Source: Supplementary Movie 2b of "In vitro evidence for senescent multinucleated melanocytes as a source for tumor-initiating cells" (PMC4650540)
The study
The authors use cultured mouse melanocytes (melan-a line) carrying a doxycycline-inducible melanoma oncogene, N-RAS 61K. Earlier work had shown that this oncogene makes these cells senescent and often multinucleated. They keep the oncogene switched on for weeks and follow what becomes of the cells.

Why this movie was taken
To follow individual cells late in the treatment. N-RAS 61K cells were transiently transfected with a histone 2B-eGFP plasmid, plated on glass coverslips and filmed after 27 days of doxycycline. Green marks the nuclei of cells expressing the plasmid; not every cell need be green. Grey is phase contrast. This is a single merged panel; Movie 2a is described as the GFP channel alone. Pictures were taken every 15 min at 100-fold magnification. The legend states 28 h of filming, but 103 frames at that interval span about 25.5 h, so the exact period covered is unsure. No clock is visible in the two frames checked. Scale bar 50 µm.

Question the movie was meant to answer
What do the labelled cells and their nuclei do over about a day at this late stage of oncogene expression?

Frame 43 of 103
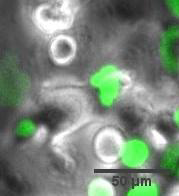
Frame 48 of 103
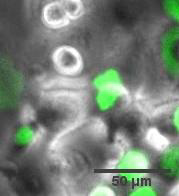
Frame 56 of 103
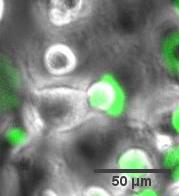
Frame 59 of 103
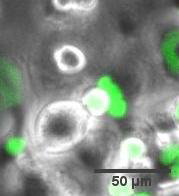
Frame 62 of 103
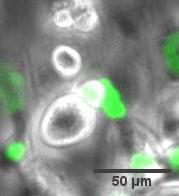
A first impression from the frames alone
One nucleus leaves the cluster outline and enters mitosis while the touching cluster stays in interphase. Seen: a compact cluster at frames 48-50 becomes an arch with a separate round lobe at frame 53. By frame 56 that lobe sits in its own refractile sphere, and its chromatin later looks condensed (notes from the matching H2B-only film). The cluster stays smooth. No labelled nucleus is seen approaching. Known: nuclei in one cytoplasm tend to enter mitosis together, because mitotic kinases are shared. Inference: if this nucleus came from the multinucleated cell, its cytoplasm was probably partitioned before mitotic commitment, so budding could release one nucleus from arrest. The alternative is a labelled cell already lying over the cluster, hidden by the saturated signal.

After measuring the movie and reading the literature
Small cell leaves multinucleated cell, then divides alone
In one filmed case, a nucleus comes out of the outline of a clump of labelled nuclei, rounds up as its own small cell and divides while the clump stays undivided; the authors already report this as budding, but the film cannot exclude a separate cell that had been lying over the clump.

Stated first: the test of origin, a membrane marker in z-stacks with unsaturated H2B, cannot be run on this film. The nearest proxy, loss of H2B from the cluster, was not found (163k for the whole outline before; 160-175k for the cluster alone after), though up to 37% of cluster pixels are clipped and brightness drifts.

The observation itself is real, in 1 of 1 emerging nucleus. A compact cluster at frame 50 shows a separate lobe at 51, distinct from an arch-shaped remainder at 52-54. By 55-56 the lobe sits in its own refractile sphere. Its chromatin is smooth until 55 and rough from 56. It shows two masses at 65, one again at 66-67, then two that move apart. The cluster stays smooth and undivided to the end. Frame 50->51 is not a splice, but comparison with Fig 2 suggests about ten frames are missing between 20 and 56.

The small nucleus therefore seems to have had its own cell by the time it looked mitotic. Two separate cells need not divide together, so there is no paradox of one nucleus dividing in a shared cytoplasm.

Whether it ever belonged to the multinucleated cell is open. For budding: no labelled nucleus arrives, and lobe number falls from about four to about three plus the bud. Movie 1 shows a nucleus leaving a multinucleated cell on a stalk (1 of 1), but that nucleus does not divide in the film (0 of 1). Against: a curved bright border lies beside the cluster from about frame 30 and over it at 43-50, arching round the lobe that emerges, and another labelled small cell divides nearby. Against the overlying cell: the border fades at 51-53, as the lobe emerges. I put budding at about 50% and an overlying cell at about 45%.

The paper reports this very cell: Fig 2c,d follows it, and the text says small cells bud and divide while parents stay multinuclear. Neosis papers describe enclosed nuclei leaving senescent giant cells and then dividing. What remains, that enclosure releases a nucleus from arrest, is an untested inference from one cell. The useful residue is a caution: this published example does not by itself prove continuity with the multinucleated cell.

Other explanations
1) A separate labelled cell over or under the cluster, hidden by saturation (about 45%). For: phase-bright edge before release, different focus, another labelled small cell dividing in the same field at 57-58 (1 cell). Against: no arrival in the 50 frames before emergence; and the bright edge disappears just as the lobe emerges (95th percentile 140, 111, 146 at 51-53), so no complete rim is seen at that moment. Values of 145-179 at 18-32 also show that bright phase over the cluster is not unique to 43-50.
2) Mitosis started inside a shared cytoplasm, then separation (about 7%). Against: chromatin is smooth while the lobe is already apart (52-55) and rough only from 56, with its own rim. For: lobe apart is not proof of separate cytoplasm, and prophase is not resolved at this scale.
3) Dying cell (about 3%). Against: two similar nuclei persist about 30 frames.
4) Splice making the emergence (about 2%). 50->51 is continuous.

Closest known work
Nearest: PMC4650540 (source, opened by passages) reports the same cell and the same claim. What is left as new is only an untested inference: enclosure before mitotic entry frees the nucleus from arrest.
PMC1664585 (Rajaraman review, opened by passages): senescent multinucleated or polyploid mothers bud nuclei wrapped in their own membrane, and the small cells 'immediately after birth, resumed symmetric mitotic division'. Differs: mostly genotoxin-treated cells; mother dies.
PMC11394378 (commentary on Walen and Rajaraman, opened): nuclei become membrane-bound, exit and divide: same order.
PMC8334289 (opened): time-lapse of irradiated 4T1 giant cells expelling small cells; pictures every 2 h.
PMC4562906 (opened): RAS-senescent multinucleated fibroblasts arise mostly from failed mitosis; origin, not release.
PMC9865596 (opened): neosis in irradiated glioblastoma; no single nucleus followed in passages read.

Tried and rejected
- H2B balance before and after release: showed no loss from the cluster, which goes against budding if taken at face value; not decisive because of clipping, drift and overlap.
- Watershed at 51 failed (bud 45 px); only 52-54 used.
- Missing frames as cause of the sudden emergence: rejected for 50->51; about 10 frames seem absent elsewhere between 20 and 56.
- Edge sharpness alone as proof of condensation: rejected, focus changes too.
- Movie 3 as control: not usable.
- Search for cell-in-cell or overlying cells mistaken for budding: no matching paper among the hits.

